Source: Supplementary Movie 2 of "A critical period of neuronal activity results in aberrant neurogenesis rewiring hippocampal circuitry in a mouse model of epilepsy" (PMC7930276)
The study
The authors label adult-born granule cells of the mouse dentate gyrus with retroviruses, raise or silence their activity at different ages, and examine their development, wiring, calcium signals and seizures, with and without pilocarpine-induced epilepsy.

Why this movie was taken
It belongs to the slice experiments on calcium in immature adult-born granule cells, about 2 weeks after retrovirus injection, apparently from sham (non-epileptic) female C57BL/6 mice. Labelled cells express the calcium indicator GCaMP6f (green, brighter when calcium rises). The text links this movie to adding exogenous GABA to the slice; the dose is not given, and whether the clip includes time before GABA is unsure. Single widefield fluorescence view of a 250 µm horizontal hippocampal slice at room temperature. Images were captured at 2 per second, but the movie has 61 frames and no clock, so its real frame interval is unsure. Scale bar 30 µm.

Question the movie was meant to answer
Does calcium fluorescence in immature adult-born granule cells change when GABA is added, and if so how?

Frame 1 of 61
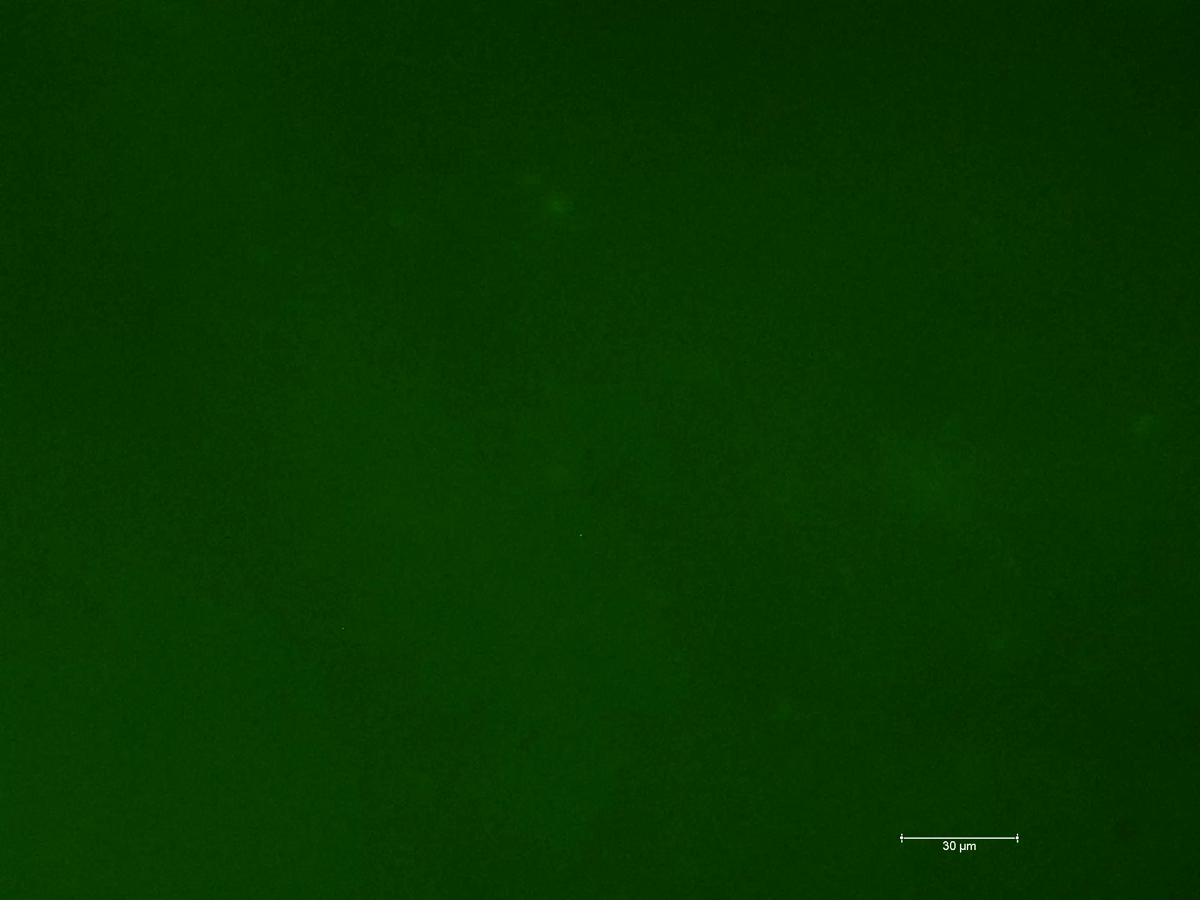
Immature adult-born granule cells are resting with low calcium at this point, as far as GCaMP6f can show: no cell body stands out clearly, and the close-up area holds only diffuse glow. A compact faint spot a few micrometres across, a similar one far from it, and a broader blurred patch about 25 µm wide are probably labelled cells or processes, some below the focal plane. GCaMP6f is dim when calcium-free, so a quiet cell can be almost invisible here, and darkness does not mean that labelled cells are absent.

These neurons are born in the subgranular zone, and at about two weeks they are extending dendrites and receive mainly GABAergic input, with glutamatergic synapses only starting to form. In other work, cells of this age import chloride through NKCC1 and have little KCC2, so opening GABA-A receptors lets chloride leave and depolarizes them. That can open voltage-gated calcium channels, and the calcium entering would brighten GCaMP6f. In mature granule cells, GABA usually inhibits instead.

Adding GABA tests whether these cells still respond in the immature way. A rise in their fluorescence would fit depolarization, while no change or a fall would fit shunting or inhibition. Whether GABA is already present is unknown, so this frame is only a provisional baseline.

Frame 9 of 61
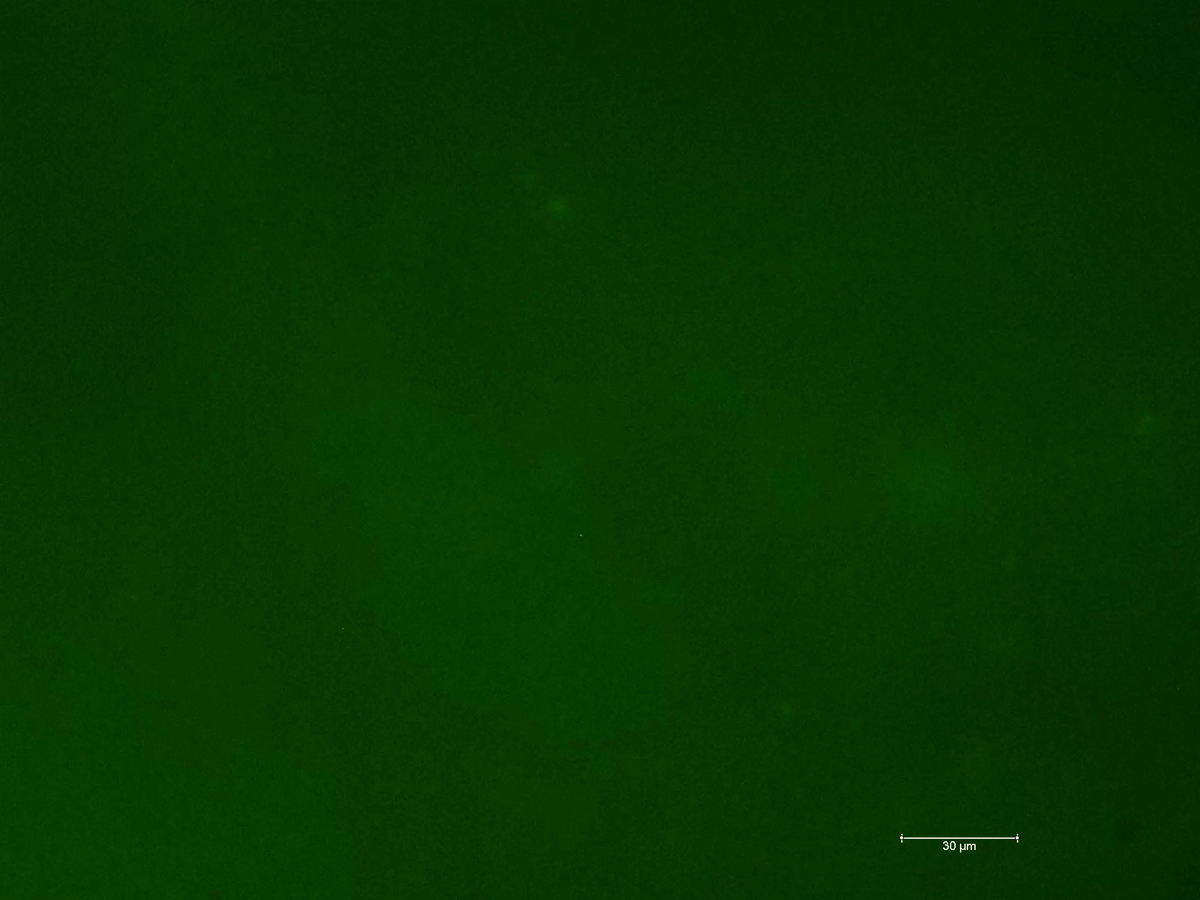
The labelled cells stay quiet through this interval, with no calcium rise that GCaMP6f can resolve. The two compact spots and the broader blurred patch keep about the same brightness, and no new cell body or dendrite emerges. The slight unevenness in the diffuse glow does not build in one direction and traces no cell, so it is not evidence of activity.

If the original capture rate was kept, this covers about 4 seconds. A strong burst of spikes would probably have left a visible signal, because GCaMP6f takes a sizeable fraction of a second or longer to decay and does so more slowly at room temperature. Single spikes, small depolarizations below the threshold of calcium channels, or activity in cells out of focus could still be missed.

The steadiness makes the first frame a more dependable baseline. It cannot tell us whether GABA has yet to reach the cells or is present without raising their calcium.

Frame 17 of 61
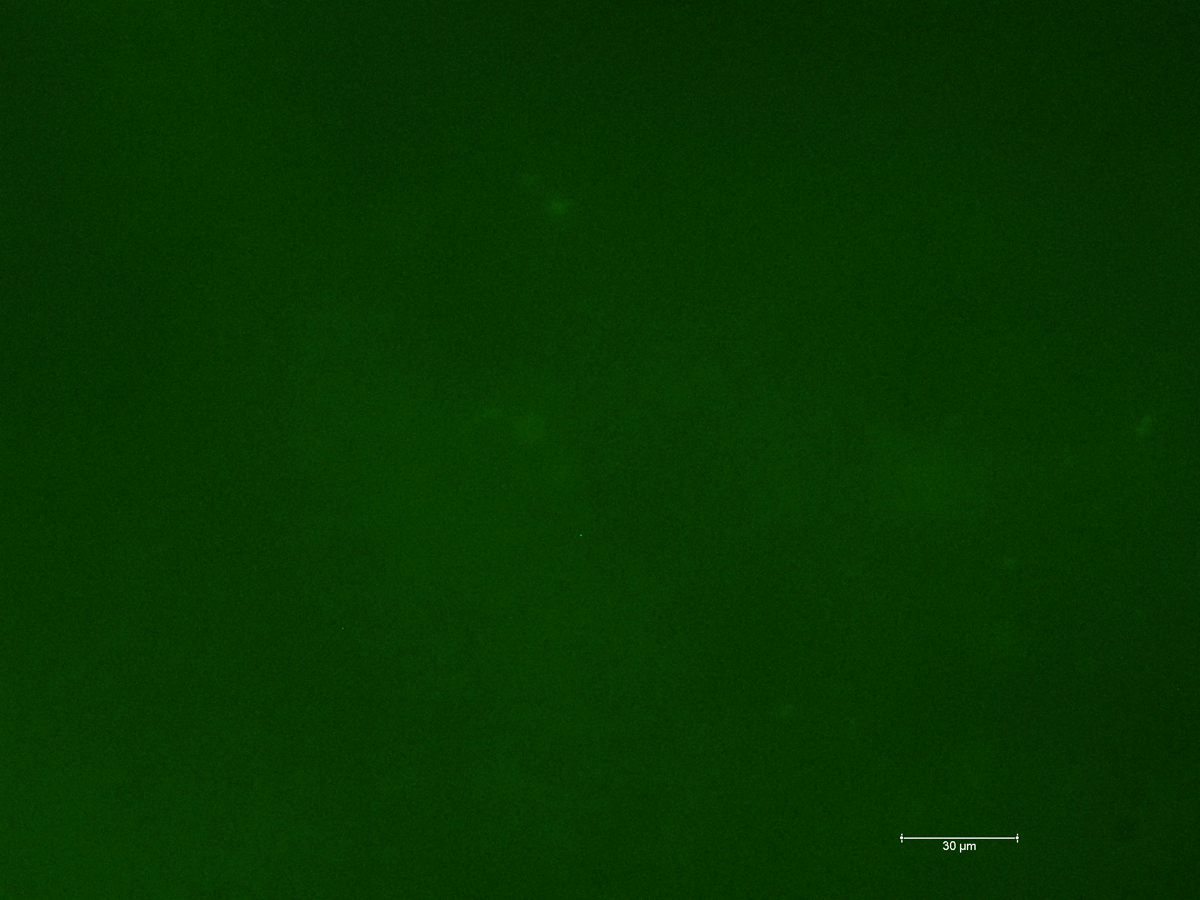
One immature granule cell first gives a small, brief calcium transient and then begins a much larger rise. At frame 10 a soma about 8 µm across and a thin process beside it glow faintly where there had been only diffuse light, then mostly fade over the next second or so at the original capture rate. The cell stays near its resting level until frame 17, when soma and process reappear more strongly. Lighting up twice in place, with the same outline, fits GCaMP6f binding calcium better than a cell moving into view.

The first event reached roughly a quarter of the level seen just after the second begins, and probably reflects a few spikes or one brief depolarization through voltage-gated channels. It could be spontaneous activity, or GABA just starting to arrive. At frame 17 the process already looks relatively further along in its rise than the soma, as expected if the same entry per membrane area fills a thin dendrite faster, though this rests on one frame.

The two compact spots and the blurred patch show neither event, so this is not a shared response; GABA may reach cells at different times, or these may not respond.

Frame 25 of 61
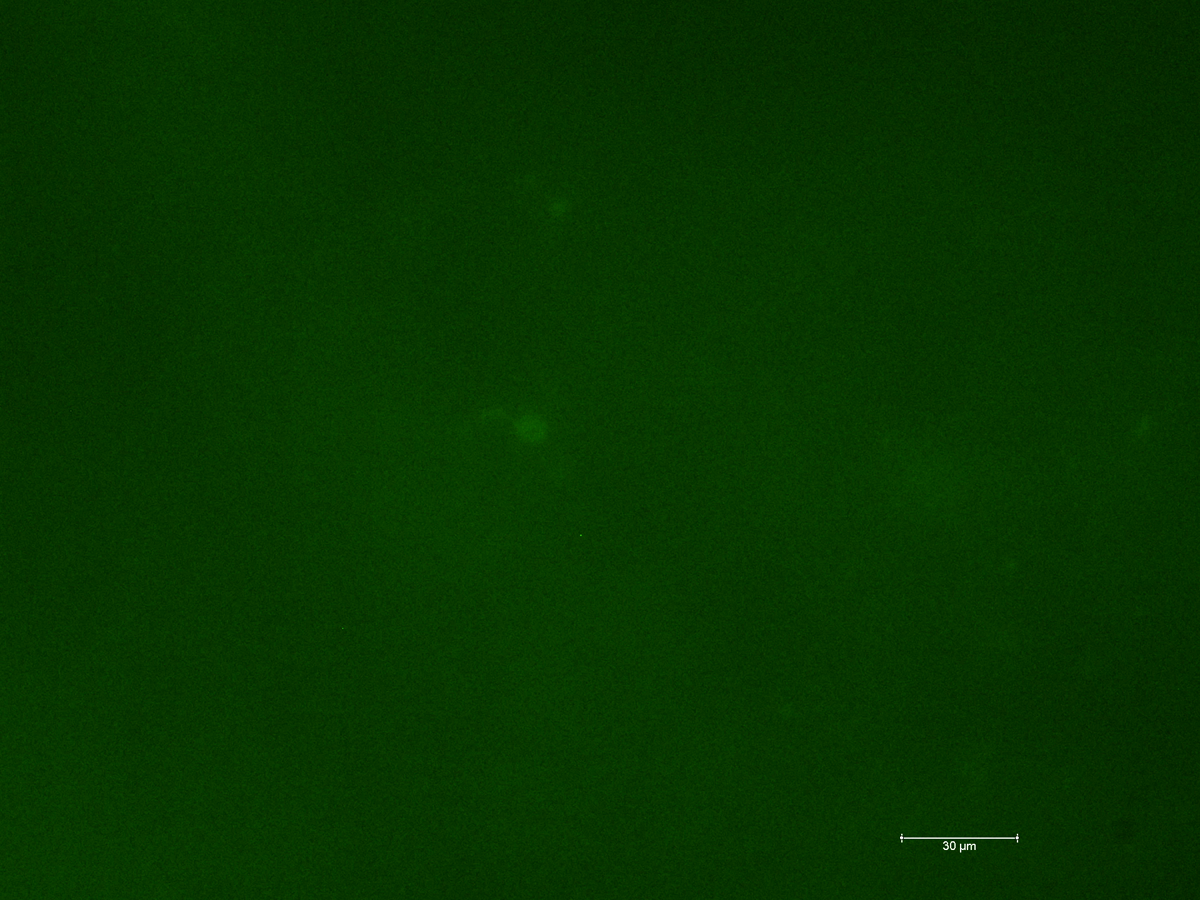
The immature granule cell has now clearly raised its calcium and is holding it up. Its soma climbs over about the first one to one and a half seconds at the original capture rate, dips by roughly a sixth, then climbs back. GCaMP6f switches on within tens of milliseconds once calcium arrives (PMC5138832), so calcium itself was probably still building up during that climb. A thin curved process, probably a dendrite, brightens with the soma and can be followed for about 14 µm in the clearer frames, so calcium is probably elevated there too.

The elevation has lasted about 4 seconds since its onset. A single brief burst should have faded noticeably by then, even with slow GCaMP6f decay at room temperature, so calcium is probably still entering or being cleared slowly. Lasting GABA-A depolarization could keep voltage-gated channels supplying calcium, helped by the high input resistance known in such young neurons, where small currents shift voltage strongly. Spontaneous firing remains possible.

The two compact spots and the blurred patch show no matching rise, which argues against a focus shift or brighter illumination, but leaves this a one-cell response.

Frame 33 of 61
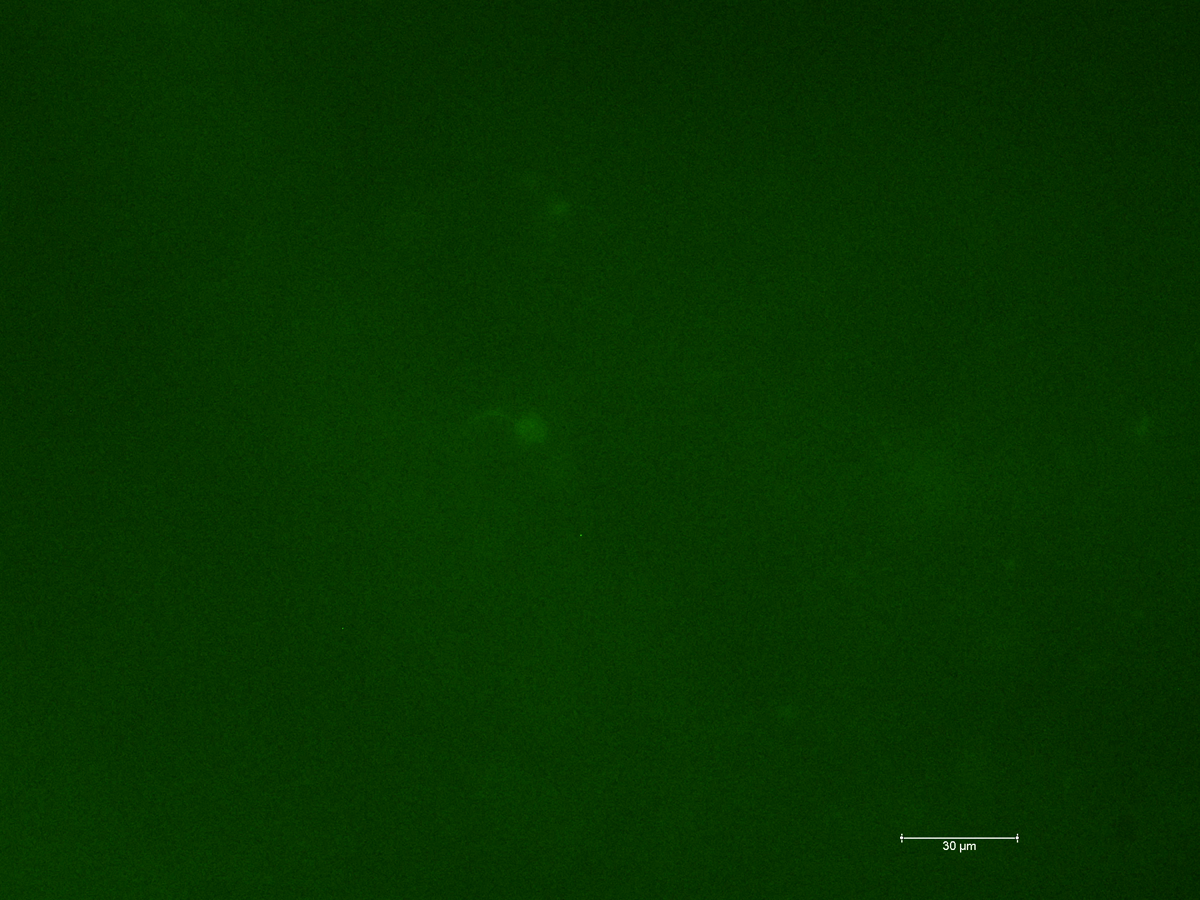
The immature granule cell is still holding its calcium high, with no decay, but the level ripples. Its soma falls and recovers by about a tenth over a second or two, and the curved process beside it, probably a dendrite and visible for about 12 µm, varies with it. Small pulses of calcium entry on top of a sustained supply would produce this pattern.

At the original capture rate, calcium has now been raised for about 8 seconds, which weakens the case for one brief spontaneous burst and favours a sustained drive. Low-threshold T-type channels inactivate within a fraction of a second, so if voltage-gated entry maintains the elevation, slowly inactivating L-type channels or repeated firing are likelier sources. The L-type channel Cav1.3 is known to support dendrite growth in adult-born granule cells from about this age (PMC5513490). Continuing GABA-A depolarization could keep either going, though release from stores or slow clearance could also contribute. At this frame rate, GCaMP6f cannot resolve single spikes within the ripples.

The two compact spots and the blurred patch still show no lasting rise, so the response remains confined to one cell.

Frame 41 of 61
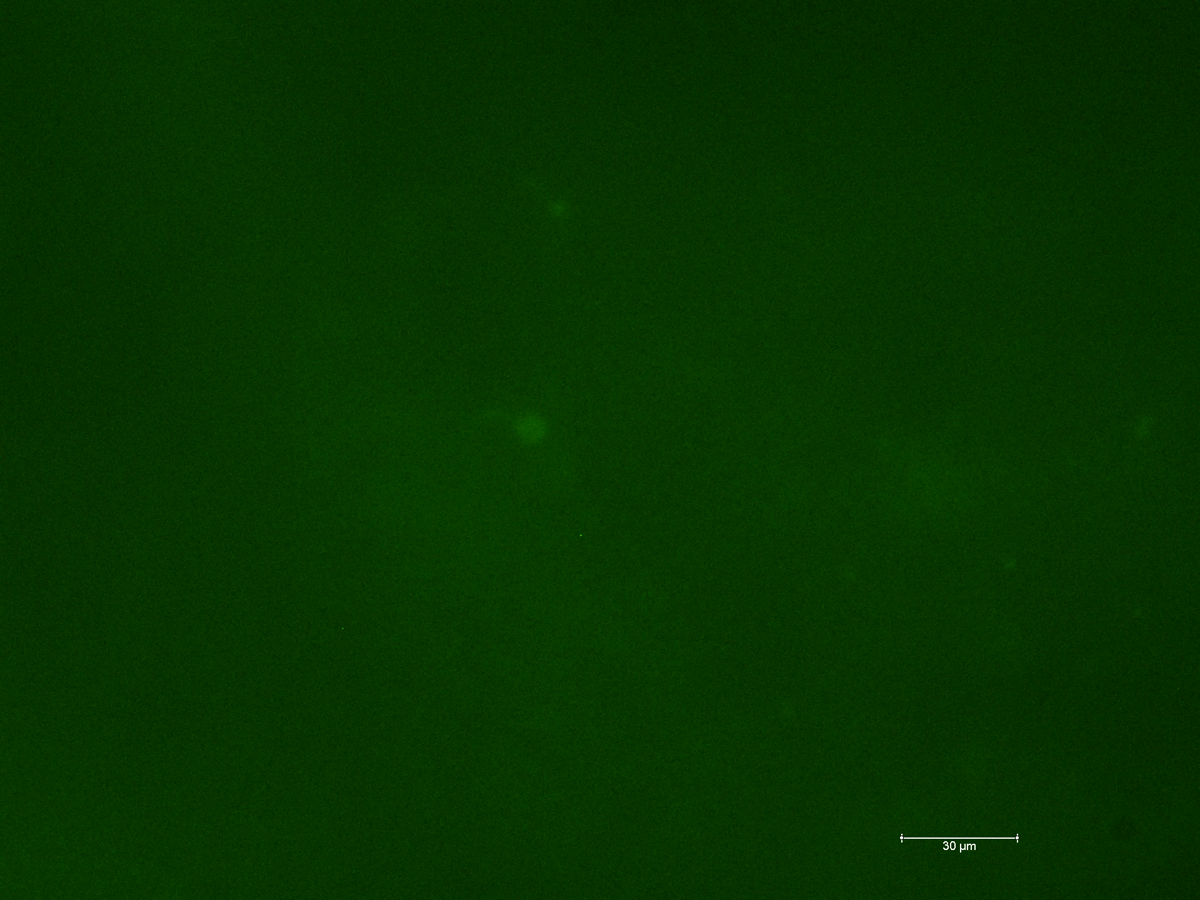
The immature granule cell shows that its calcium elevation is being actively renewed: the level drops and then rebounds higher. Around frame 36 the soma loses about a quarter of its raised signal, and over the next two seconds at the original capture rate it climbs to roughly a quarter above the level it held just after the rise, before falling partway again. The process beside it, probably a dendrite, dims and brightens in step, and loses proportionally more in the dip. Other labelled spots do not dip or brighten with it, so focus, illumination and compression are poor explanations.

The drop within about a second shows that the cell can still remove calcium quickly, which weakens the idea that it is simply failing to clear it. A pause in firing or channel opening followed by stronger entry would explain both halves. A thin dendrite has much membrane for its volume, so its pumps and exchangers should lower calcium faster when entry slackens, as its deeper dip suggests.

The elevation has lasted about 12 seconds. If GABA is the drive, enough GABA-A current must survive receptor desensitization, and NKCC1 would probably have to keep replacing the chloride that leaves. Neither can be seen here, and this is still one responding cell.

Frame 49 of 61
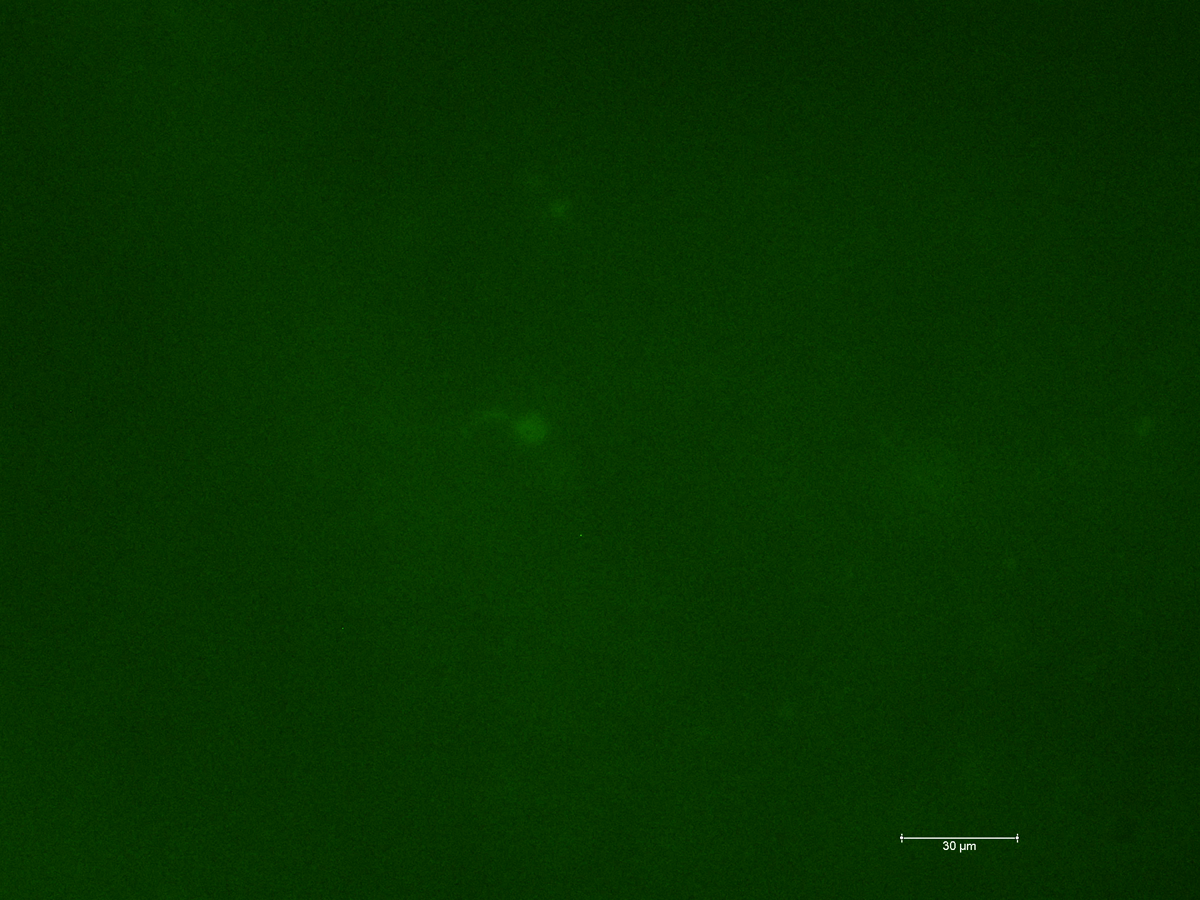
The immature granule cell goes through another calcium wave on top of its sustained elevation. Its soma starts in a shallow trough, rises to a peak around frames 45 to 47, loses about a sixth by frame 48 and begins to recover. This peak comes about 3 seconds after the previous one at the original capture rate. The curved process, probably a dendrite and visible for about 15 µm, peaks slightly earlier and drops more deeply at frame 48 before returning, so its fading is probably a real fall in calcium rather than retraction.

Repeated waves over a raised floor fit bursts of firing or channel opening in a cell kept depolarized, with the thin process following changes in entry more closely because it clears calcium faster. Calcium-activated potassium channels could end each burst: in younger rat granule cells, BK and T-type channels together drive voltage oscillations that raise calcium (PMC7084234). Waves of store release are another possibility.

Calcium has now been raised for about 16 seconds. The soma has not visibly swollen and the process shows no clear beading, which weakly argues against severe injury. The other labelled spots show no lasting rise, and GABA remains a plausible but unproven cause.

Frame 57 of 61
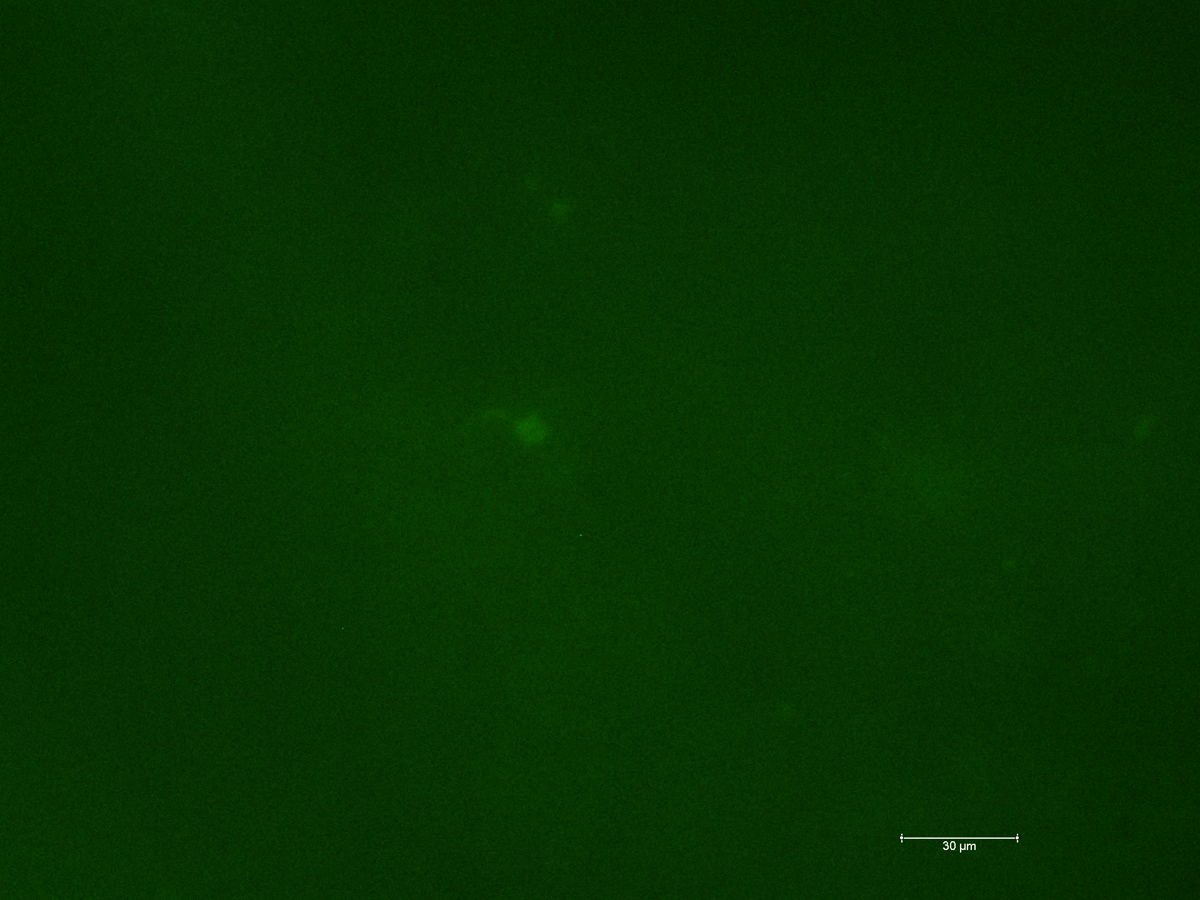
The immature granule cell is still raising its calcium slowly, about 20 seconds after the rise began if the original capture rate was kept. Its soma now sits about a third above the level it held in the first seconds of the elevation, with smaller ripples than before, and the neighbouring process, probably a dendrite, has climbed by a similar proportion. The other labelled spots show no comparable climb and the surrounding glow has dimmed slightly, probably by bleaching, so brighter illumination cannot explain it, and no second cell has joined.

Entry therefore probably still slightly outpaces removal by pumps and exchangers. Depolarization that deepens or firing that becomes denser would do this, as would calcium-triggered release from stores or gradually tiring clearance. The continuing climb and the earlier dips show that GCaMP6f was not fully saturated at those earlier levels, although the smaller ripples could mean it is approaching its ceiling.

Because the cell never recovers in view, the movie so far shows a rise and a sustained, slowly growing elevation but not whether it reverses. Washing out GABA, or blocking GABA-A receptors or NKCC1, would separate GABA-driven depolarization from spontaneous firing or failing calcium clearance.

